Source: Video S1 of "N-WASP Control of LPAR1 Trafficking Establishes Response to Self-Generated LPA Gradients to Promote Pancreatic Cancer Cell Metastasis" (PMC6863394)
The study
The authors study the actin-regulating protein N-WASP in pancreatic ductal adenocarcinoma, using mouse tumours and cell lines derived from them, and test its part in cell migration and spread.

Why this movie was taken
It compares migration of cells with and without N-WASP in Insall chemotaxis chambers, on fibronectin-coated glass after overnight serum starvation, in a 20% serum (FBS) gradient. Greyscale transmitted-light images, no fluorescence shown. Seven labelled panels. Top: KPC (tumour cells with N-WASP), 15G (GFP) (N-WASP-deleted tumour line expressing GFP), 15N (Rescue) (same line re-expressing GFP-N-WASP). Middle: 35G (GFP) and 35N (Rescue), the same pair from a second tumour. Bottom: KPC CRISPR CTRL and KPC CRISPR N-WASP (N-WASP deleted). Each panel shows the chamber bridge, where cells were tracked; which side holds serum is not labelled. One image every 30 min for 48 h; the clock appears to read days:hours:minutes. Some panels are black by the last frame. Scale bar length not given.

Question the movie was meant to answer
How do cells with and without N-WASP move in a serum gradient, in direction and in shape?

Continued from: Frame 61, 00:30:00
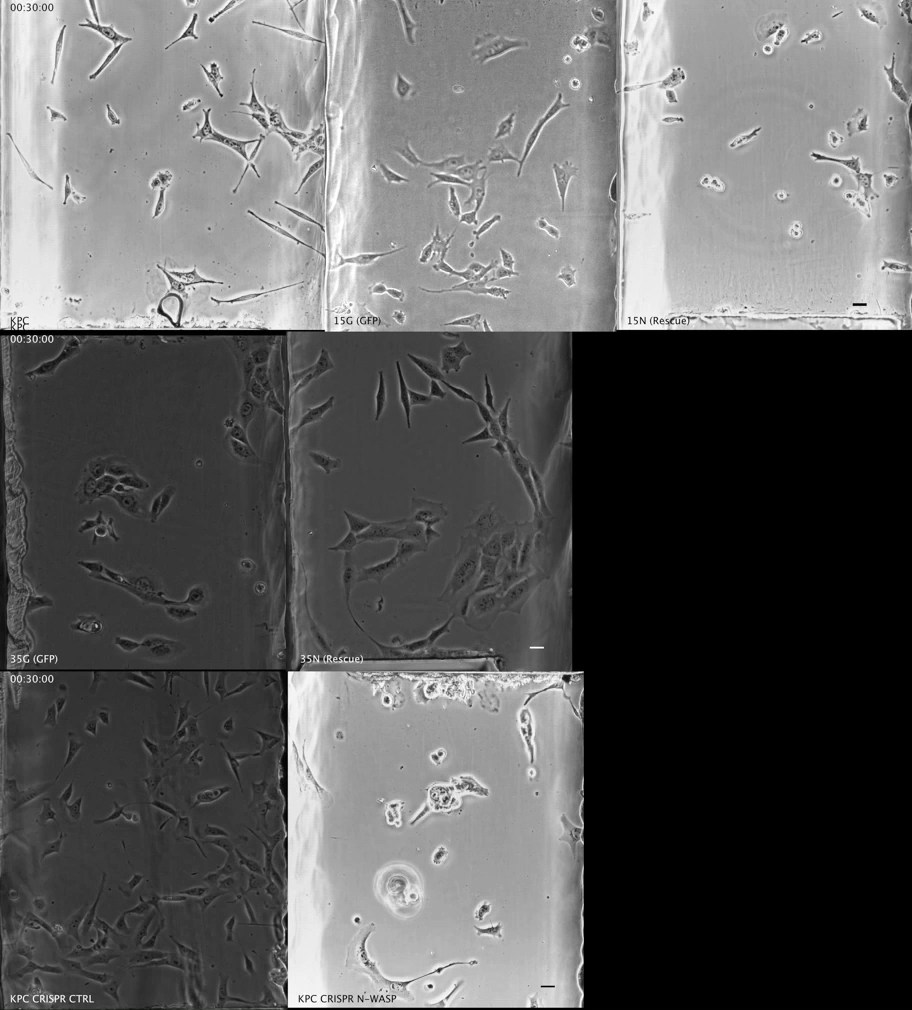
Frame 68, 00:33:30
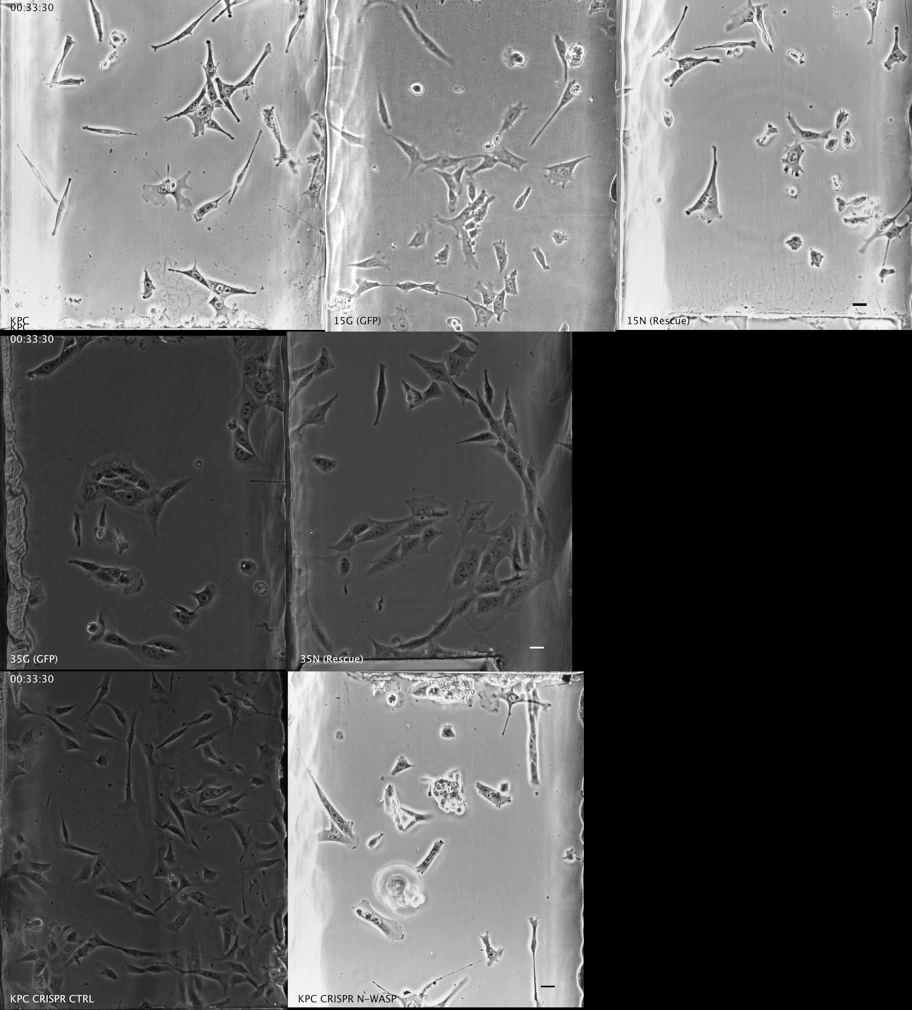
Cells that rounded up are spreading again, and several prove to be pairs of daughters. In 15N, the refractile pair left by the large rescue cell spreads by 31:00 as two cells lying side by side; by 33:30 they share one tapered tail while their lower ends splay apart. A second refractile pair nearby stretches into two attached cells and parts by about 32:00. Both favour division over death. The two CRISPR N-WASP daughters on the right also become pointed or elongated and move apart, so re-spreading and repolarising do not require N-WASP, probably because WAVE-driven actin assembly and integrin adhesion suffice.

The CRISPR crescent comes apart after 31:00: the fan-shaped cell draws back, while its neighbour keeps the long process at the lower edge. A spindle leaves the mid-bridge group. In 35G, the broad junction ends because its flat middle cell enters division, rounding by 32:00 with one taut fibre still reaching its former neighbours, pinching at 32:30 and re-spreading by 33:30. 15G cells re-form chains through thin contacts. In 35N, the long arc retracts, but the cells below stay joined to the main cluster.

Several KPC spindles move leftward from the right edge, while another cell changes from elongated to many-pointed, losing a single axis. Shared steering remains unconvincing.

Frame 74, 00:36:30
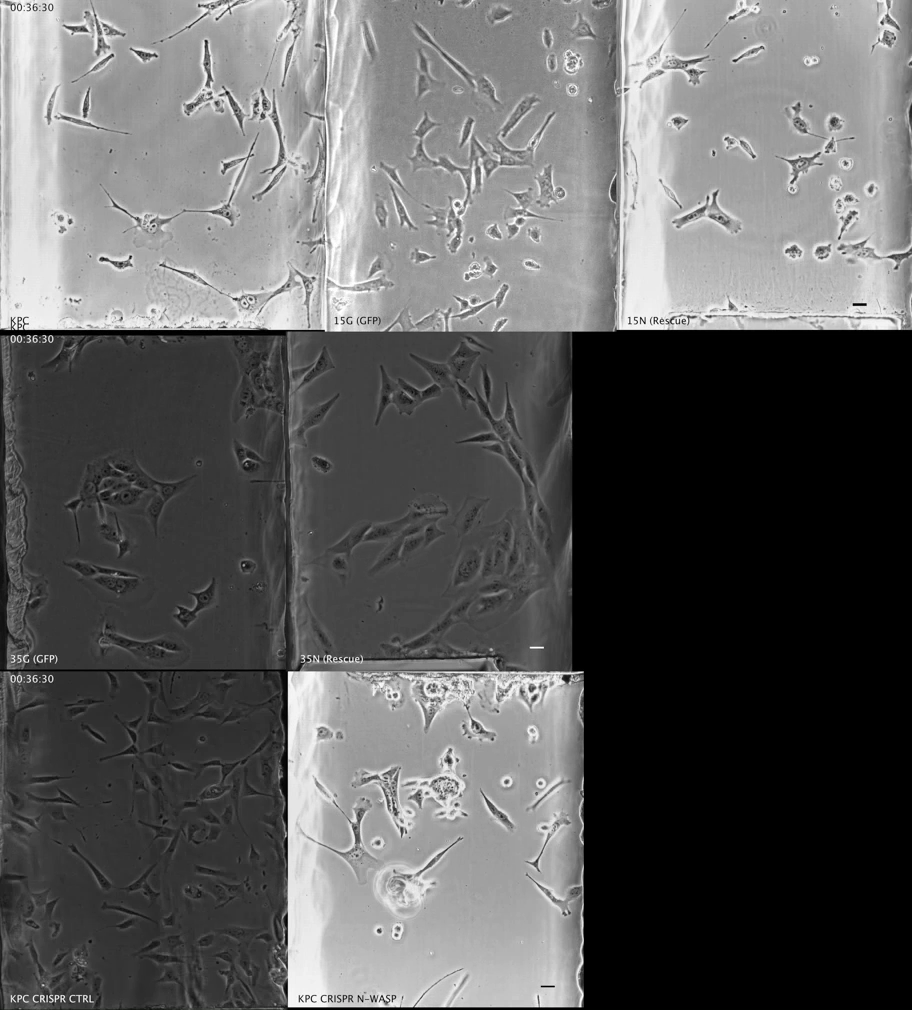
The tumour cells keep separating, joining and dividing, with no shared heading in any panel. In KPC, the upper group disperses into single cells. The many-pointed cell regains an axis, then sends a long process that meets a wedge-shaped neighbour by about 36:00, so losing polarity was temporary.

In 35N, a spindle rounds up by 34:30 with thin fibres still anchored along its old axis, shows two bodies in line at 35:00, then re-spreads along that axis by 35:30 and touches the neighbouring group. This is probably mitosis, where such fibres generally guide re-spreading (PMC7614879). In CRISPR N-WASP, the fan-shaped daughter, now elongated, rounds by 36:00 and becomes two small bodies by 36:30, most likely dividing again about 15 hours after its parent did.

The 35G cell that divided does less well. At 35:30 it is two bodies with a bright border between them, but by 36:30 the border has gone and two nuclei appear to share one outline. Cytokinesis may have failed, though one daughter could be sliding under the other. Other 35G cells rejoin their island, so the loosening I described was reversible. 15G cells lose their lower chain within half an hour but knit a branched network mid-bridge. Forming and breaking contacts therefore does not require N-WASP.

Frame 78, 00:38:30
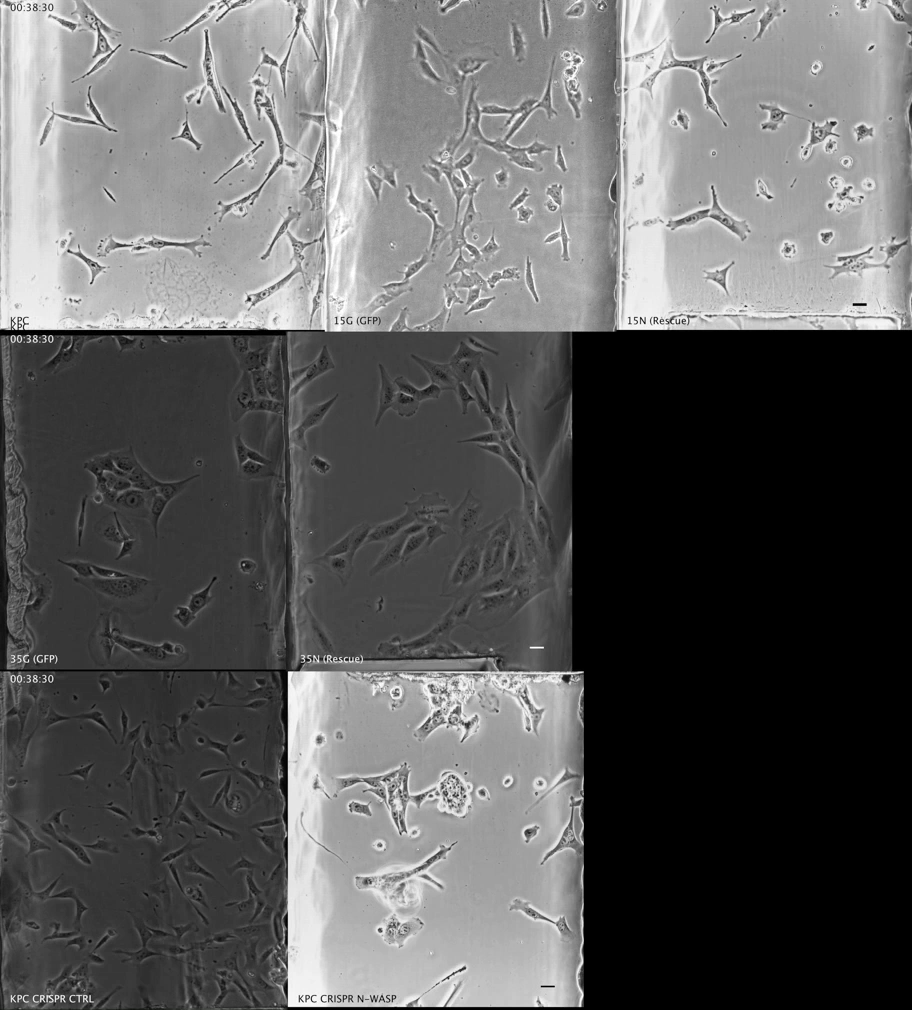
The motile tumour cells are tearing free of anchored tails as well as retracting them, with or without N-WASP. In CRISPR N-WASP, a fan-shaped cell that came in from the left edge moves right onto its neighbour while its tail stretches behind. Between 37:30 and 38:00 the body parts from this tail, which remains on the glass. The many-pointed KPC cell likewise leaves a thin remnant behind by 37:30, then elongates and lies end-to-end with a neighbour. Probably contractile pull exceeds the strength of the thin tail before its integrin adhesions let go, so rear release can be incomplete in both genotypes.

The two small CRISPR N-WASP bodies left by the earlier fan spread from 37:30 and by 38:30 are two flat cells, each with its own nucleus, so that rounding was division, not death. A CRISPR N-WASP spindle lengthens, then is replaced within half an hour by a compact cell at its lower end, perhaps entering mitosis or losing adhesion. A 35G cell leaves the island as a spindle, while 15G cells extend their network back toward the lower edge. 35N cells barely move. Headings remain mixed, so steering is still unconvincing.

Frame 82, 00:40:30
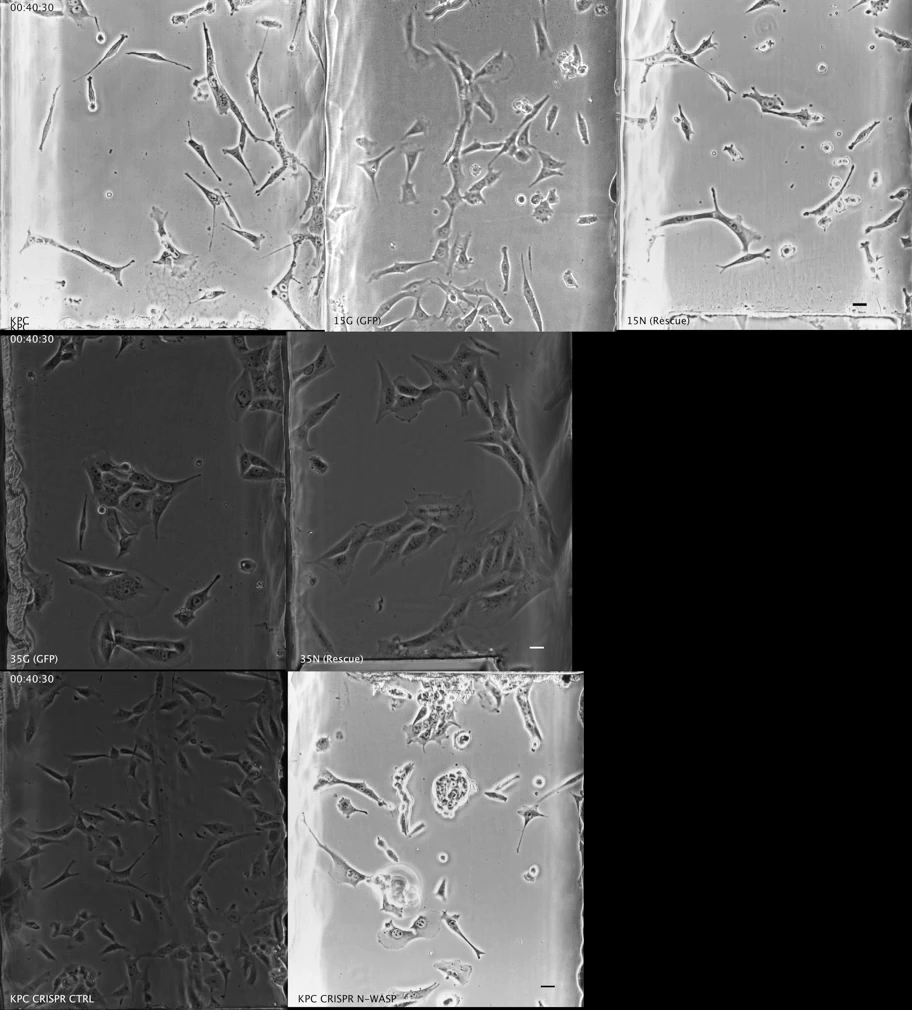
The N-WASP-deleted CRISPR cells can reverse their heading and dismantle contacts quickly. The cell that tore its tail first lies stretched along its neighbour, away from the tail it left on the glass; the neighbour then draws off as a separate pointed body by 40:00. By then a process again runs from the cell along the old tail's path, and by 40:30 the cell body has shifted toward it. I called that tail abandoned, but either a fine tether survived or the cell re-contacted the remnant. New protrusion along it probably uses WAVE and integrins.

The mid-bridge group holds until 39:30, then breaks within an hour into a spindle and several small refractile bodies, and drops its link to the rounded cluster. Contraction could pull these contacts apart, though division or death may contribute.

Two 15N cells joined by a thin strand draw into an end-to-end pair, and several compact rescue cells elongate. KPC cells also rearrange. 35G and 35N barely move, and headings remain mixed.

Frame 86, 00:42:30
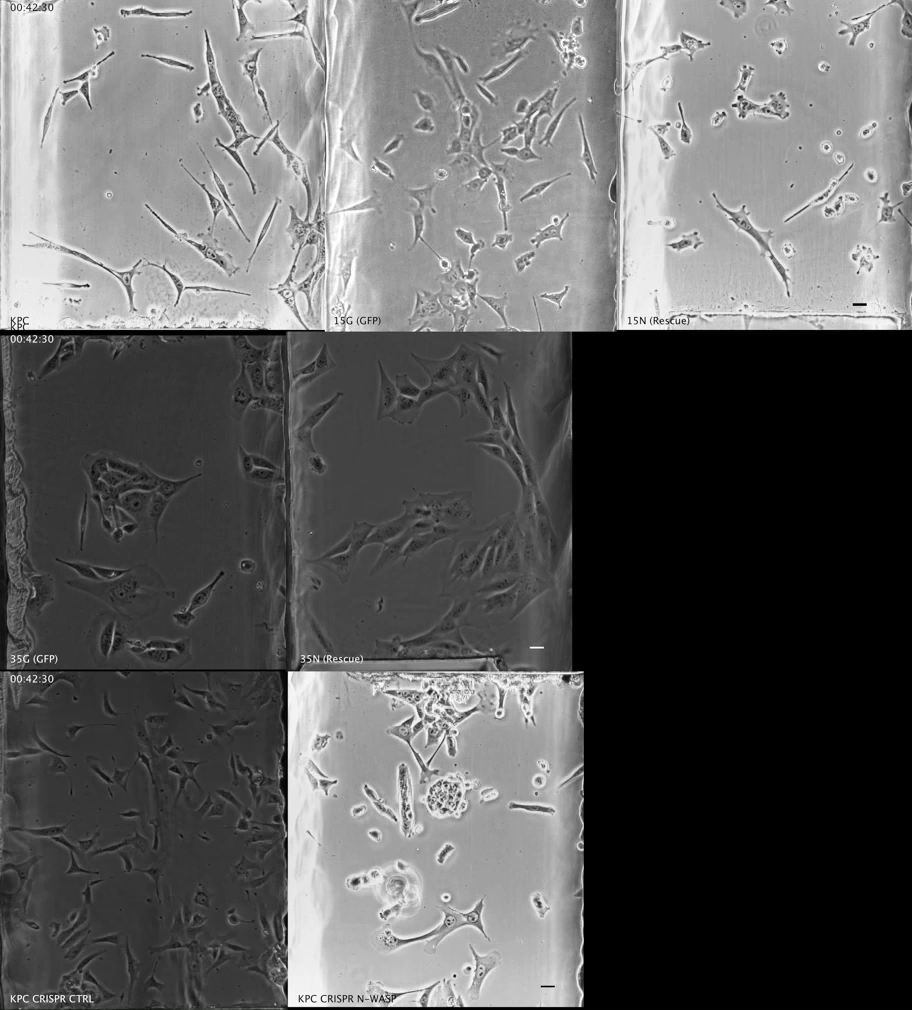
The tumour cells are again pulling in long processes, and this time one N-WASP-deleted CRISPR cell loses its spread shape altogether. The cell that had shifted back toward its old tail stays stretched until 41:00. By 41:30 it has given way to small refractile bodies near its former front, with a thin remnant on the glass, so the reversal I described did not persist. Rapid contraction with adhesion loss fits, but mitosis or death cannot be separated here.

Nearby CRISPR N-WASP cells still extend: below, the two daughters of the earlier fan stretch apart but stay joined by a long process, and a third cell meets one of them. The upper group sends processes down to the rounded cluster. Another cell loses its downward tail by 42:00 and becomes a spindle. Protrusion and retraction therefore continue without N-WASP.

In 15N, the branched shape proves to be two daughters end to end, each with its own nucleus. By 42:30 the left one has let go and rounded at the left margin, leaving the right one as a spindle. 15G cells dismantle their lower network and regroup, a 35G junction parts after 42:00, and 35N barely changes. Shared steering remains unconvincing.

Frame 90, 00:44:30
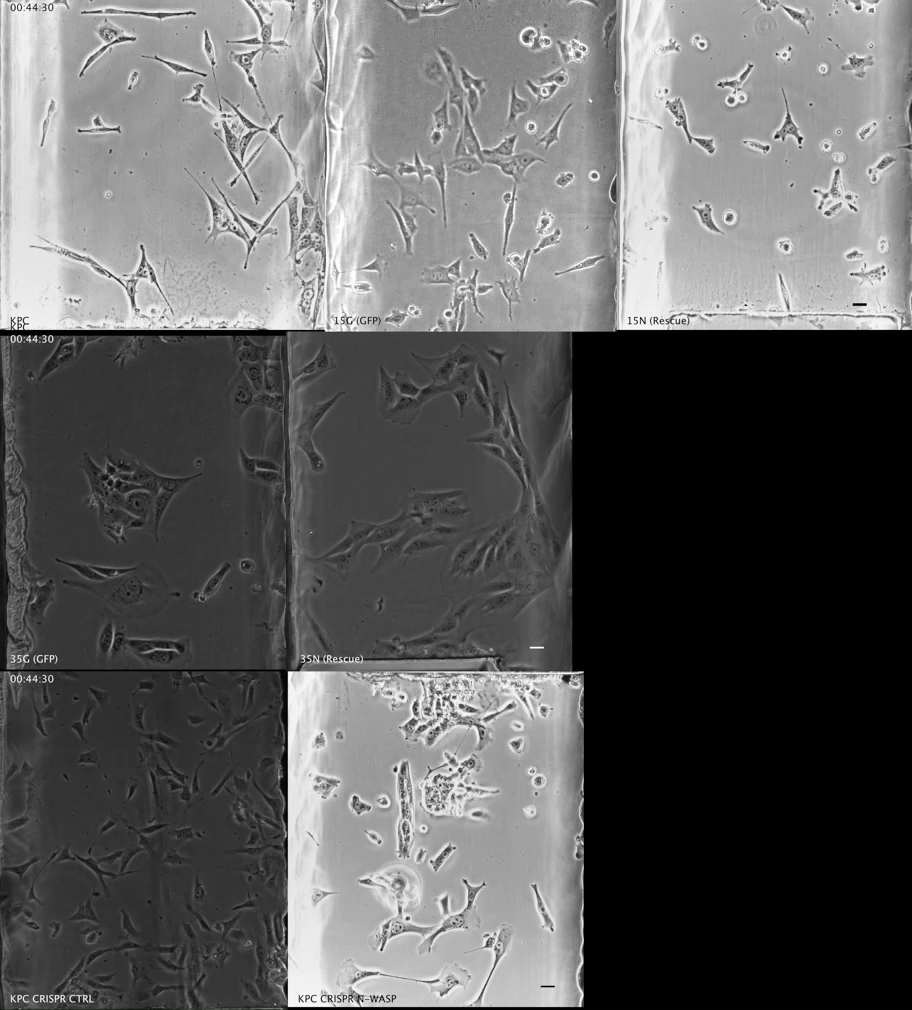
The N-WASP-deleted CRISPR cells are re-spreading, which makes death a less likely explanation for much of the rounding at 42:30. Refractile bodies near the former front elongate by 43:00 and send a long leftward process by 44:00; a small pointed cell sits at its far end by 44:30, perhaps a separated daughter. Compact cells on the right also become wedges or spindles. The rounded cluster starts sprouting processes after 43:00, while a cell from the upper group draws down onto it, leaving a thin tether. Integrin adhesion and WAVE-driven actin assembly probably suffice here.

Near the lower edge, two cells lacking N-WASP spread at opposite ends of a taut strand, so neighbours or late daughters can pull in opposing directions.

In 15N, an end-to-end pair separates by about 43:30 and one cell grows a long process. Of the two daughters that parted at 42:30, the left one breaks down into ragged remains, probably dying, while the right one, a large spindle, rounds up by 44:30, perhaps to divide. 15G knits a chain across the bridge. A 35G spindle apparently rejoins its island; 35N barely changes. Headings remain mixed.

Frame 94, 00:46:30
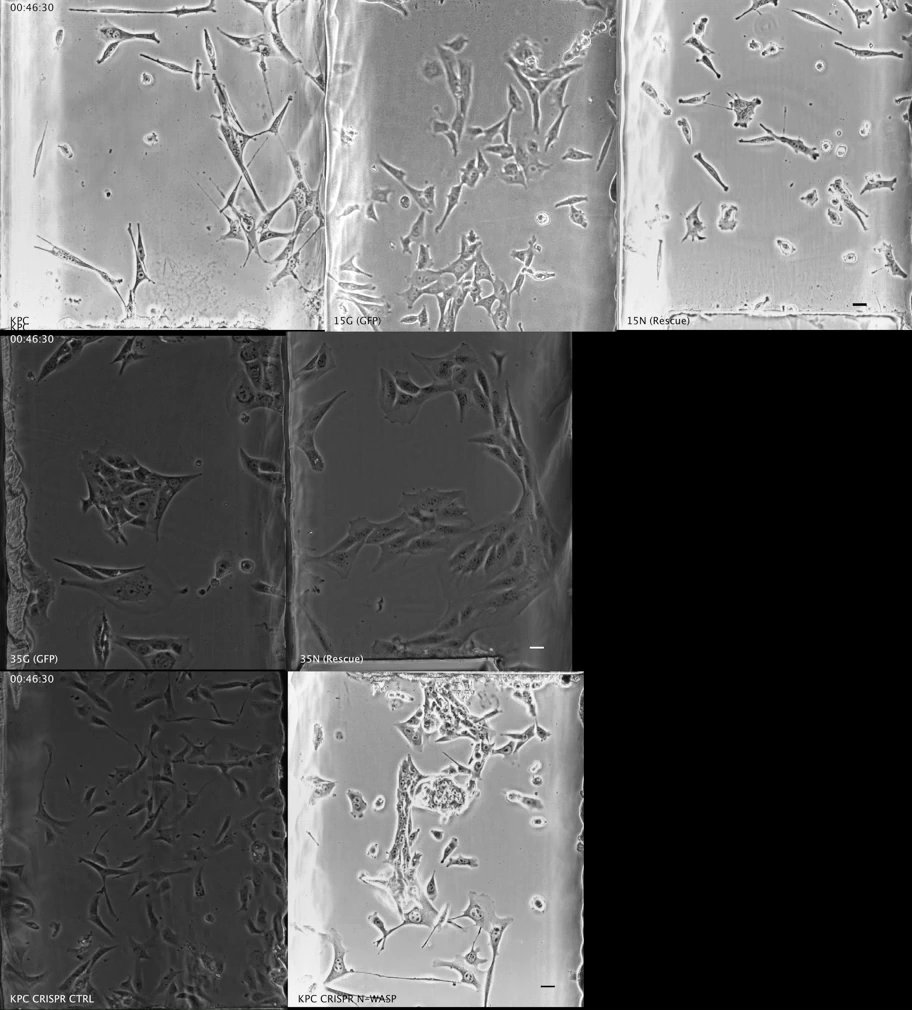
The N-WASP-deleted CRISPR cells are now linking their separate groups into one branching network. Cells from the upper group extend down its right flank and form a chain onto the rounded cluster by about 46:00. Meanwhile the upright column sprouts points at its base after 45:00, reaches the flat cell below, and by 46:30 also touches the cluster. Extension and new contact thus persist without N-WASP, probably using WAVE-driven actin and cell-cell adhesion. The cluster itself draws most of its processes back in, so its re-spreading was partial. The taut strand below still holds. Not every cell survives letting go: the small pointed cell at the left margin rounds by 45:30 and leaves only debris by 46:00, so it probably died. A spindle on the right collapses within half an hour into a round cell with a short-lived tail.

In 35G, another spindle shrinks into a small body with beaded fragments, which could be failed rear release or death. Several compact 15N cells become spindles, a KPC spindle rounds up, and 15G breaks its chain across the bridge into new clumps. 35N barely changes, and headings stay mixed.

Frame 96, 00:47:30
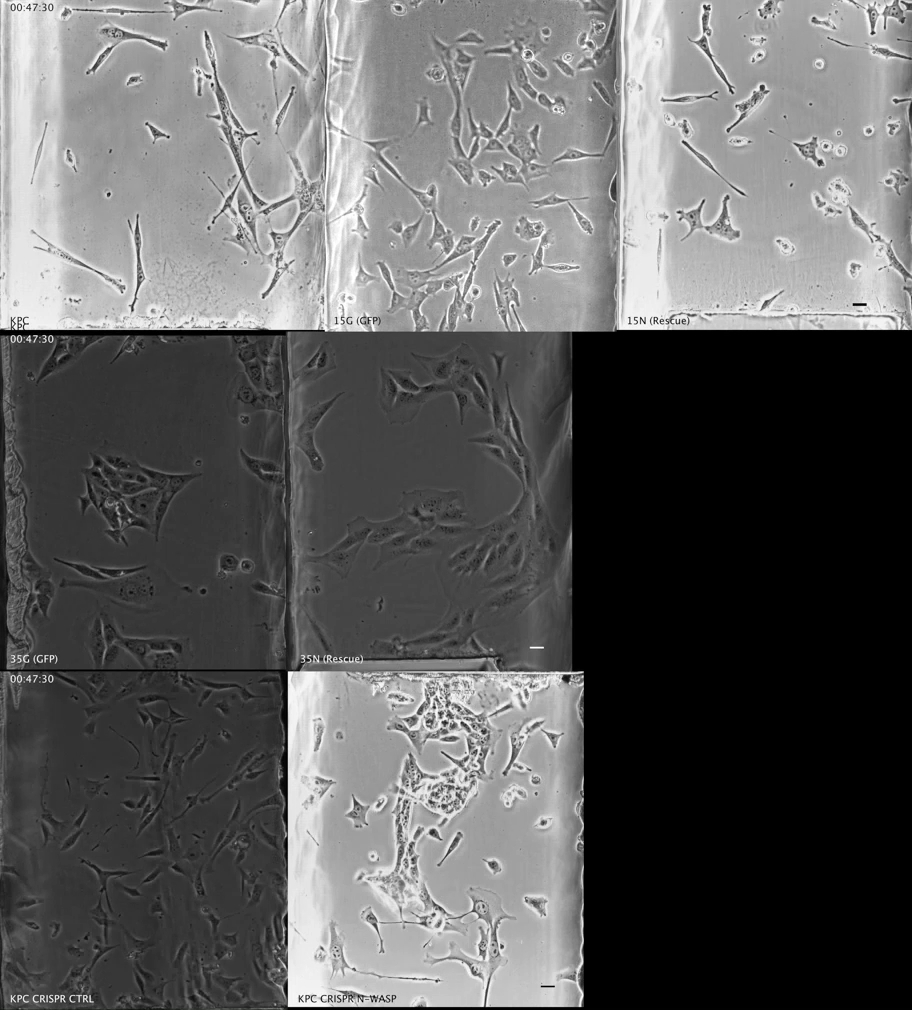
The N-WASP-deleted CRISPR cells keep consolidating their network, while the taut strand near the lower edge finally gives way. Its right-hand cell lets go by 47:30 and joins neighbours just above, leaving the strand on the glass, so the pull probably broke the attachment before the strand retracted. Meanwhile the flat cell below the column becomes linked by thin processes to cells on both sides, and the flank around the rounded cluster thickens.

N-WASP rescue cells in 15N show the same plasticity: a compact cell spreads into a wedge by 47:00 and touches its branched neighbour, whereas a long mid-bridge cell contracts into a pointed body trailing a thin tail. A compact KPC cell also regains points, and a thin-tethered KPC cell becomes a free spindle.

In 35G, the small body pulls up beside a round cell, leaving its beads behind, which favours failed rear release over death. 15G regroups, 35N barely changes, and headings remain mixed.

